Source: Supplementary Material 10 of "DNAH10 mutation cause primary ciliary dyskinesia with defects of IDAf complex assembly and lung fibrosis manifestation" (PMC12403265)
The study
The authors examine DNAH10, an inner-arm dynein heavy chain of motile cilia, in two people carrying variants in both copies of the gene and in Dnah10 knockout mice made with CRISPR-Cas9. They look at airway cilia, lung tissue and proteins.

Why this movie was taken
It is one of the high-speed recordings of living ciliated airway tissue, most likely nasal mucosa. The file has no informative caption or label, so it is unsure whether the sample is from a mouse (wild type or Dnah10 knockout) or from a person (a girl with DNAH10 variants or a normal control). It is a single greyscale panel, apparently transmitted light, with no fluorescent marker described. For mice, nasal mucosa from 40-day-old animals was placed in culture medium in a glass-bottomed dish and filmed through a 100× oil lens at about 200 frames per second; settings for the human samples are not given. Playback speed and scale are not stated.

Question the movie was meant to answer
Do the cilia of this sample move, and if so, how fast and in what pattern?

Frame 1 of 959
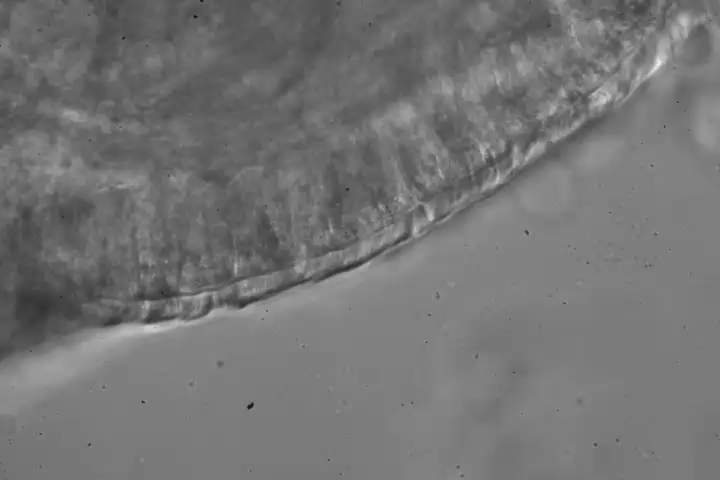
This is a strip of living airway epithelium seen edge-on, most likely nasal mucosa. Tall columnar cells stand side by side, as the faint vertical striations show, and their apical membranes line up as a thin dark boundary, where basal bodies would anchor the cilia. Beyond it the multiciliated cells carry a dense, nearly continuous fringe of cilia facing the culture medium.

In healthy airway, each cilium bends because dynein motors, fuelled by ATP, slide neighbouring microtubule doublets past one another. Outer arms mainly supply power and beat frequency, while inner arms shape the bend. DNAH10 is known as a heavy chain of the two-headed inner-arm dynein (I1/f), so losing it could leave cilia present but stiff, weakly bending or poorly coordinated. Neighbouring cilia normally beat slightly out of phase, producing metachronal waves that drive mucus along. The recording asks whether that machinery works here; the genotype is unknown.

At this moment the tissue has built cilia of fairly even length, so there is no gross loss of them along this edge. The fringe is uneven, with darker folds and steps along its tips, probably groups of cilia leaning differently. These could be phases of a travelling wave or static, bent tufts; one frame cannot distinguish them.

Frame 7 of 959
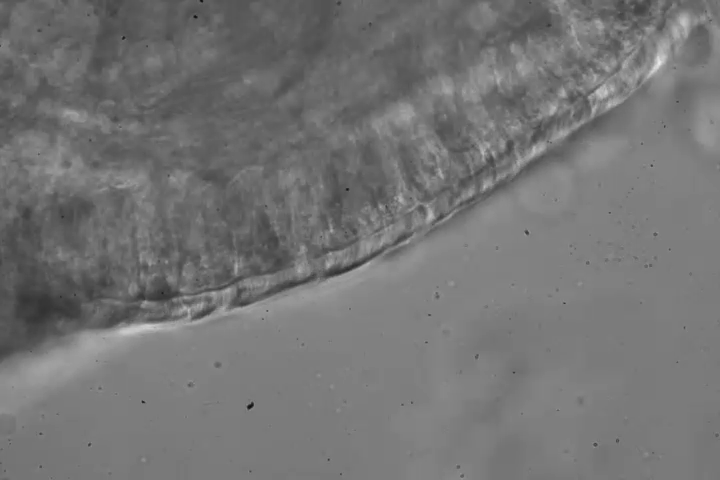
The cilia are moving, so the tufts of the first note are not simply static. Within six frames their leaning groups rearrange along much of the fringe, while the columnar cells and apical boundary hold still, placing the motion in the cilia. Toward the darker end of the strip, the steep fold flattens and striated, leaning bundles appear in a different arrangement. Farther along, other folds also shift, so many cells are active.

Such rapid, local shape change fits dynein-driven bending, with neighbouring groups at different phases. Passive swaying seems less likely, since adjacent groups change differently. The folds may belong to a metachronal wave, but its direction and a complete beat cannot be read from this short interval. If these are original 200 fps frames, it spans about 30 ms, probably only part of a beat.

A particle in the medium drifts slightly, possibly carried by ciliary flow. Movement alone does not establish normal DNAH10 function or genotype.

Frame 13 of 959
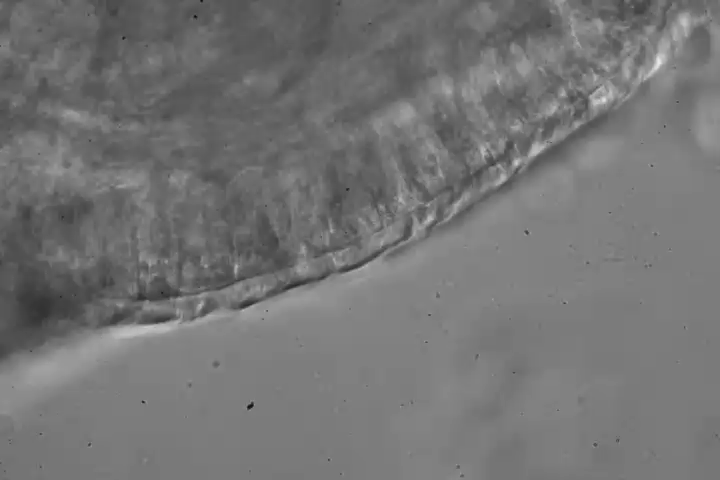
The cilia keep bending actively, and the motion stays within the fringe: their leaning groups take on new shapes while the apical membranes and columnar cell bodies stay in register. Near the darker end of the strip, an upright bundle beside a sharp step first shifts slightly. The step then gives way to a more even, slanted array, and by the end new folds stand in its place. Bundles farther along the epithelium also change their lean, so activity is not confined to one cell.

This fits groups of cilia passing through different parts of the bending cycle, probably as dynein activity switches between sides of each axoneme. Fine striations soften late in the interval, but that is partly compression, not cilia losing their structure. No fold can be followed long enough to give a wave direction, and no group clearly completes a cycle, so frequency and stroke quality remain open.

Particles in the medium barely move, so the flow suggested earlier is not yet supported; so short an interval cannot exclude it.

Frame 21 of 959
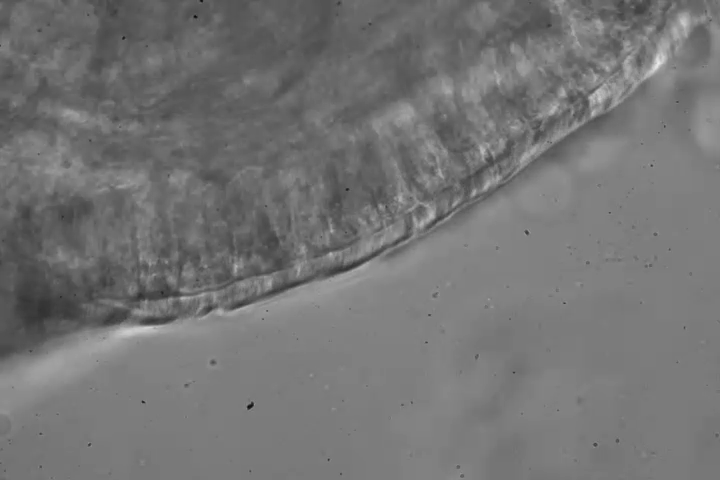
Cilia on neighbouring cells near the darker end come into a similar posture, so a long stretch of the epithelium now looks coordinated rather than broken into separate tufts. The bumpy fringe first loosens into slanted bundles, then becomes an even band of fine, nearly parallel striations running from the apical membranes to the tips. A step survives only near the darker end, probably a boundary between groups at different phases. The cells beneath stay still, so the reshaping comes from the cilia.

Such local alignment probably reflects hydrodynamic coupling, in which each beating cilium pushes fluid against its neighbours. Near the darker end no group has yet returned to its starting shape. In the middle of the strip, however, cilia are now back close to their posture in the first frame, so their beat is shorter than about 20 frames, or 100 ms at 200 fps. The cells therefore do not all keep one rhythm, and some of the alignment may be a passing coincidence.

The free particles that can be followed all drift slightly toward the darker end, while the many fixed specks are probably on the glass or optics. This revives the idea of ciliary flow, though bulk drift remains possible.

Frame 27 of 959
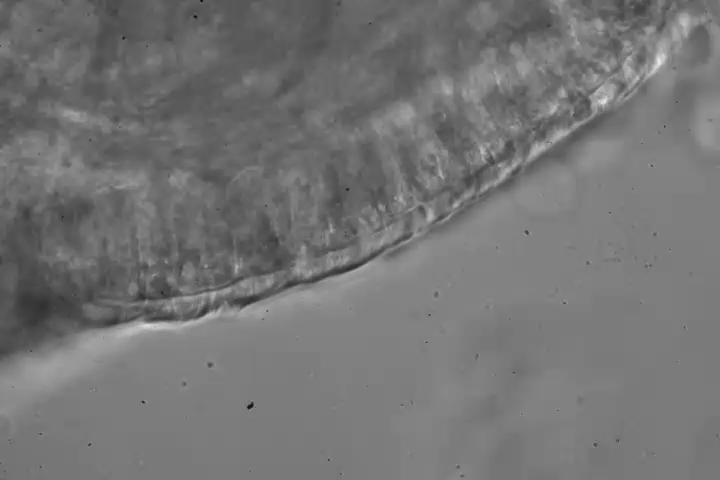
The cilia near the darker end leave their shared posture and split into phases again, so the alignment in the last note was brief. The even band first curves beside the surviving step, and by the end it has become several bowed bundles with ragged tips. Their curvature suggests bending along the axonemes, as expected when dyneins slide doublets unequally along a cilium, rather than rigid tilting at the base. Farther along, the tip line stays smoother, so phase differs between regions.

The step also creeps along the epithelium, away from the darker end, while the apical boundary stays put. This is the first hint of a wave direction, though a short shift could also be one bundle changing shape. Some free particles keep drifting the opposite way. If both trends hold, the wave would run against the flow (antiplectic), the arrangement that simulations of airway cilia find most efficient for transport (PMC5845650), but bulk drift is not excluded.

Rhythm also differs between regions. Mid-strip cilia now repeat the posture they held 18 frames earlier, a rate near 11 beats per second if frames are 200 fps originals, while no full cycle is yet clear near the darker end. Genotype remains open.

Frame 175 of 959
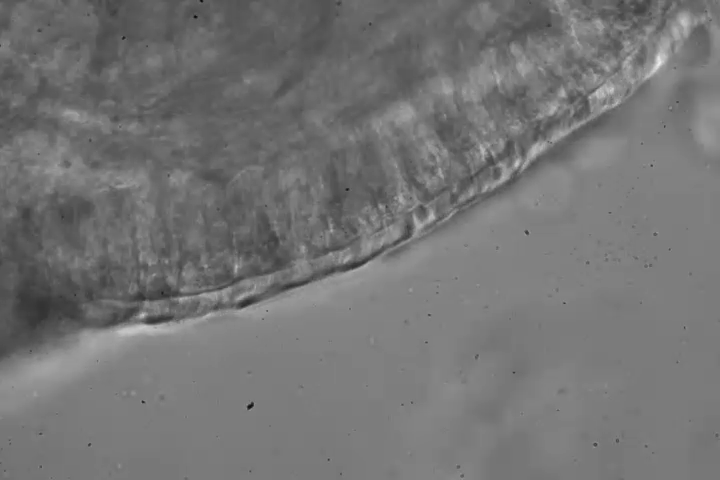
The cilia are still beating, and the slower cycle near the darker end can now be read. There, an upright, striated array breaks into bowed bundles, a cleft opens between them, and the upright array returns about 23 to 26 frames later. If these are original 200 fps frames, that is roughly 8 beats per second; undocumented resampling or temperature could change this or its meaning. Farther along the same edge the cilia beat faster, about 11 per second mid-strip and about 19 in one patch beyond it, so neighbouring cells run their axonemes at different rates.

During this cycle the cleft travels progressively away from the darker end, then merges into the next step. Along much of the edge, cilia farther from that end also lag slightly behind their neighbours, which strengthens the case for short metachronal waves in that direction. Eighteen free particles followed over these frames all drift the other way, and those nearer the fringe generally move farther. That pattern fits ciliary pumping with an antiplectic wave, although a bundle's own swing could mimic part of the phase lag.

Cell bodies and ciliary cover look unchanged, so the dyneins sustain rhythmic, locally coordinated bending. Subtle waveform defects remain possible, and genotype is still unknown.

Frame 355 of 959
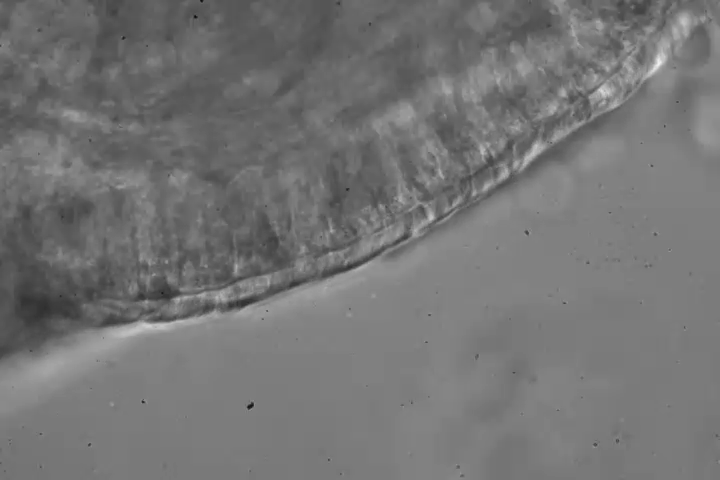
The cilia keep beating with much the same rhythm, so the axonemes are still converting ATP into repeated bending with no visible fatigue. Near the darker end, a fairly even array folds, a bundle bows with its tips leaning toward that end, and a cleft opens beside it, closing as striated cilia straighten across it. A similar posture returns after about 26 frames, or nearly 8 beats per second if these are original 200 fps frames, agreeing with the earlier estimate. The bowed phase lasts several frames, while the cleft closes faster, probably because the bundle's strokes are unequal in speed.

The cleft itself stays almost in place this time. As it closes, a new step appears nearer the darker end, which is the start of the next fold rather than the cleft moving backward. The cleft is thus a poor guide to wave direction, and beside it the beat still lags progressively away from the darker end.

Cell bodies and ciliary cover are unchanged. All twelve particles that can be followed drift toward the darker end, in line with a steady ciliary current. Regular beating and flow still cannot be equated with effective mucus clearance or normal DNAH10.

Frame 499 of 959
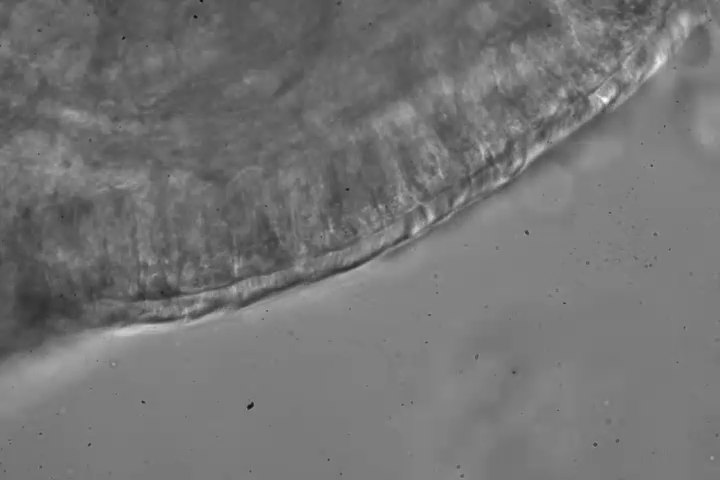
The cilia hold a steady rhythm, so their axonemes are still sustaining dynein-driven bending. Near the darker end, ragged, striated bundles settle into a smoother fringe, then a cleft opens between two groups, is widest for only a few frames, and closes as the fringe evens out. A roughly similar ragged posture returns after about 26 frames, again near 8 beats per second if the frames are original. The match is imperfect, so groups probably vary slightly from beat to beat.

While open, the cleft shifts very little, as in the previous cycle, so it behaves as a boundary between groups rather than as the crest of a travelling wave.

Ciliary cover and cell bodies are unchanged, and nearly every particle that can be followed drifts toward the darker end, the fastest near the fringe covering about half a cilium length in this one beat. In *Chlamydomonas*, the I1/f mutant ida1 showed both a smaller bend (about 102 against 138 degrees) and slower beating (about 55 against 71 Hz) than wild type (PMC11656769). Without a matched control at known temperature and frame rate, this steady rate alone cannot reveal whether DNAH10 is present.

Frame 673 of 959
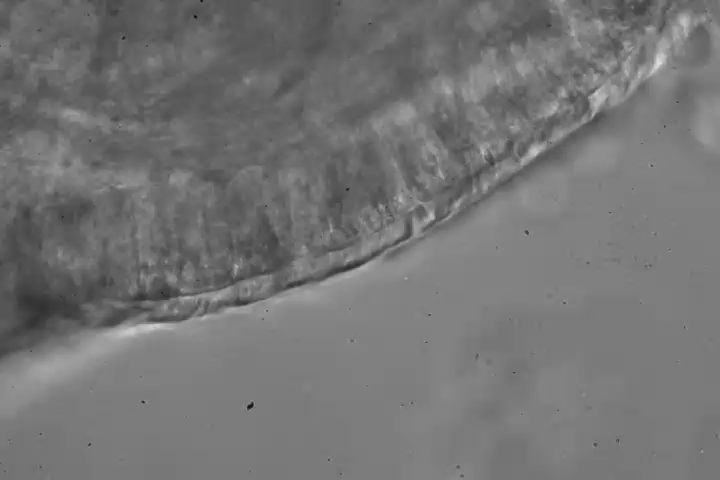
The multiciliated cells remain in the same working state, with intact ciliary cover and steady apical membranes, so dyneins are still bending the axonemes rhythmically. Near the darker end, slanted bundles open into ragged, stepped groups, then straighten into an upright striated array that folds again within about three frames. A partly similar slanted posture returns after roughly 26 frames, supporting the earlier rate estimate. Getting upright takes longer than folding. This asymmetry probably reflects different parts of an effective-recovery cycle, but single cilia are not resolved well enough to assign the strokes.

The step between groups now edges away from the darker end, whereas it held nearly still in the last two cycles. That agrees with the phase lag found along much of the fringe, though one bundle edge changing shape could do the same.

Most free particles that can be followed again move toward the darker end and the rest barely move, so the cilia probably keep up a directed current. My earlier remark about fatigue deserves little weight: at 200 fps, only about 3.4 seconds have passed.

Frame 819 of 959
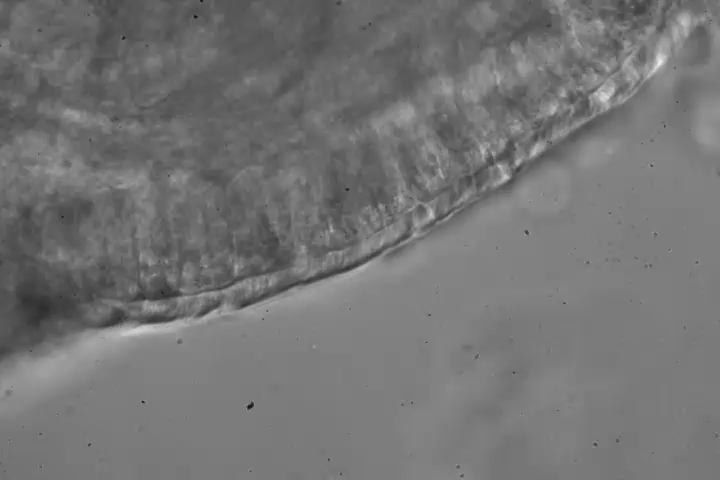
The cilia keep their rhythm and keep moving fluid. Over this beat all sixteen free particles that can be followed drift toward the darker end, and one of those nearest the fringe covers more than half a cilium length while most distant ones move only a third as far or less. Faster motion close to the cilia fits ciliary pumping better than bulk drift, although the particles' depths may differ.

In the beat itself, an open cleft beside upright cilia closes within about three frames. A smoother, slanted fringe then lasts several frames before a bowed bundle leans toward the darker end and the cleft reopens. This match comes after about 23 frames, nearer 9 beats per second at 200 fps, within the earlier range.

The cleft stays nearly in place, so it is probably a lasting phase boundary between ciliary groups. It lies where the dominant rate steps from about 7.5 to nearly 9 beats per second. Two groups at such different rates should slip in and out of phase, which could explain why the cleft's shape and movement vary from beat to beat. Ciliary cover and cell bodies are unchanged.

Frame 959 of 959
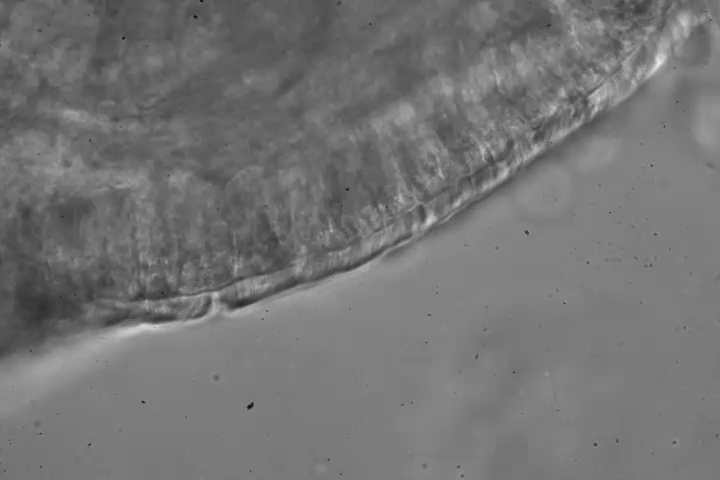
The cilia end the recording still beating, so dynein-driven bending has lasted throughout, about 4.8 seconds if these are original 200 fps frames. Near the darker end, upright, striated cilia fold within about three frames, and bundles pass through a slanted posture before the fringe smooths. A bundle then bows, its tips leaning toward that end, and opens a cleft. The phase boundary returns to nearly its starting place after about 26 frames, again near 8 beats per second, though the bundle is bowed more sharply.

The step first moves away from the darker end; the later cleft shifts slightly back. At this boundary the motion is therefore probably one bundle edge swinging to and fro, while in most stretches on either side the beat lags away from the darker end, as a short travelling wave would.

All nine free particles that can be followed drift toward the darker end, as in earlier beats, so the current has persisted and runs against that phase lag, an antiplectic arrangement if the lag is a true wave. These cilia are clearly not immotile and they move fluid, but subtle waveform defects, mucus clearance and DNAH10 status remain unresolved.

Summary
Multiciliated columnar cells line the tissue edge and face the medium with a dense fringe of cilia. Dynein motors normally bend each axoneme using ATP, with DNAH10 contributing to the inner-arm I1/f complex known to shape the bend. Here the cilia beat from first frame to last, about 4.8 seconds if the frames are original 200 fps, while the cell bodies and apical membranes stay still.

Groups near the darker end straighten into an aligned array (frame 21, about 0.1 s), fold, bow and part at a cleft, then close again, every 23–26 frames. The kymograph, crossing the fringe there, repeats inverted-V patterns at roughly this spacing below a flat apical boundary, with no lasting pause or obvious slowing. Farther along, the cilia beat faster, so the epithelium is a patchwork of local rhythms. Over short stretches, beating mostly lags away from the darker end, while the cleft itself stays nearly in place. Throughout the movie, essentially all traceable free particles drift toward the darker end, about three times faster near the fringe than far from it. The cilia therefore drive a steady current, against the apparent local waves (antiplectic).

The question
The movie largely answers it. Whether the cilia move is clear: they do, as frames 1–27 and the whole kymograph show. At 200 fps, the dominant rate is about 7.5–9 beats per second near the darker end, 11–14 mid-strip, and mostly about 15–19 farther along; these hold only if no frames were resampled. In most patches the rate is steady throughout. For comparison, mouse airway cilia in one study averaged about 14 Hz at room temperature and 19 Hz at 37 °C (PMC9178357).

The pattern is rhythmic, with locally coordinated bending, rapid folding and slower straightening near the darker end. Individual cilia are not resolved well enough to measure amplitude or assign effective and recovery strokes. The movie excludes general immotility along this edge, but cannot identify genotype or exclude a subtle waveform defect. A companion recording (Supplementary Material 11) shares the same fixed specks, so probably the same optics. Its cilia move slowly without a sharp beat rate and its particles barely drift, so the current here is not a general feature of the setup; that sample is also unlabelled.

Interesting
1. The cilia part repeatedly at nearly the same site near the darker end (frames 819–959). The dominant rate steps there from about 7.5 to nearly 9 beats per second, so it probably marks a border between independently paced groups slipping in and out of phase. I am fairly sure it recurs, less sure why. A cell border, a non-ciliated cell or a change in basal-body polarity could each contribute; membrane and basal-foot staining after filming would test this.

2. Farther along, a kink across the fringe looks alike in frames 1, 21, 175, 673 and 959, but it is not static: cilia there repeat every 18 frames with a strong component at twice that rate. Either they beat near 22 per second, or near 11 and cross the same place twice per beat. Just before the kink, a short stretch moves only about a third as much as its neighbours; it could be a non-ciliated cell, or cilia out of focus. Through-focus imaging would distinguish these.

3. Why neighbouring patches differ more than twofold in rate is unclear. Cell-to-cell calcium or ATP, damage near the darker end, or local load are possible; low confidence. Calcium imaging, single-cilium tracing and changing the medium's viscosity would help, and matched wild-type and knockout samples would test any link to DNAH10.

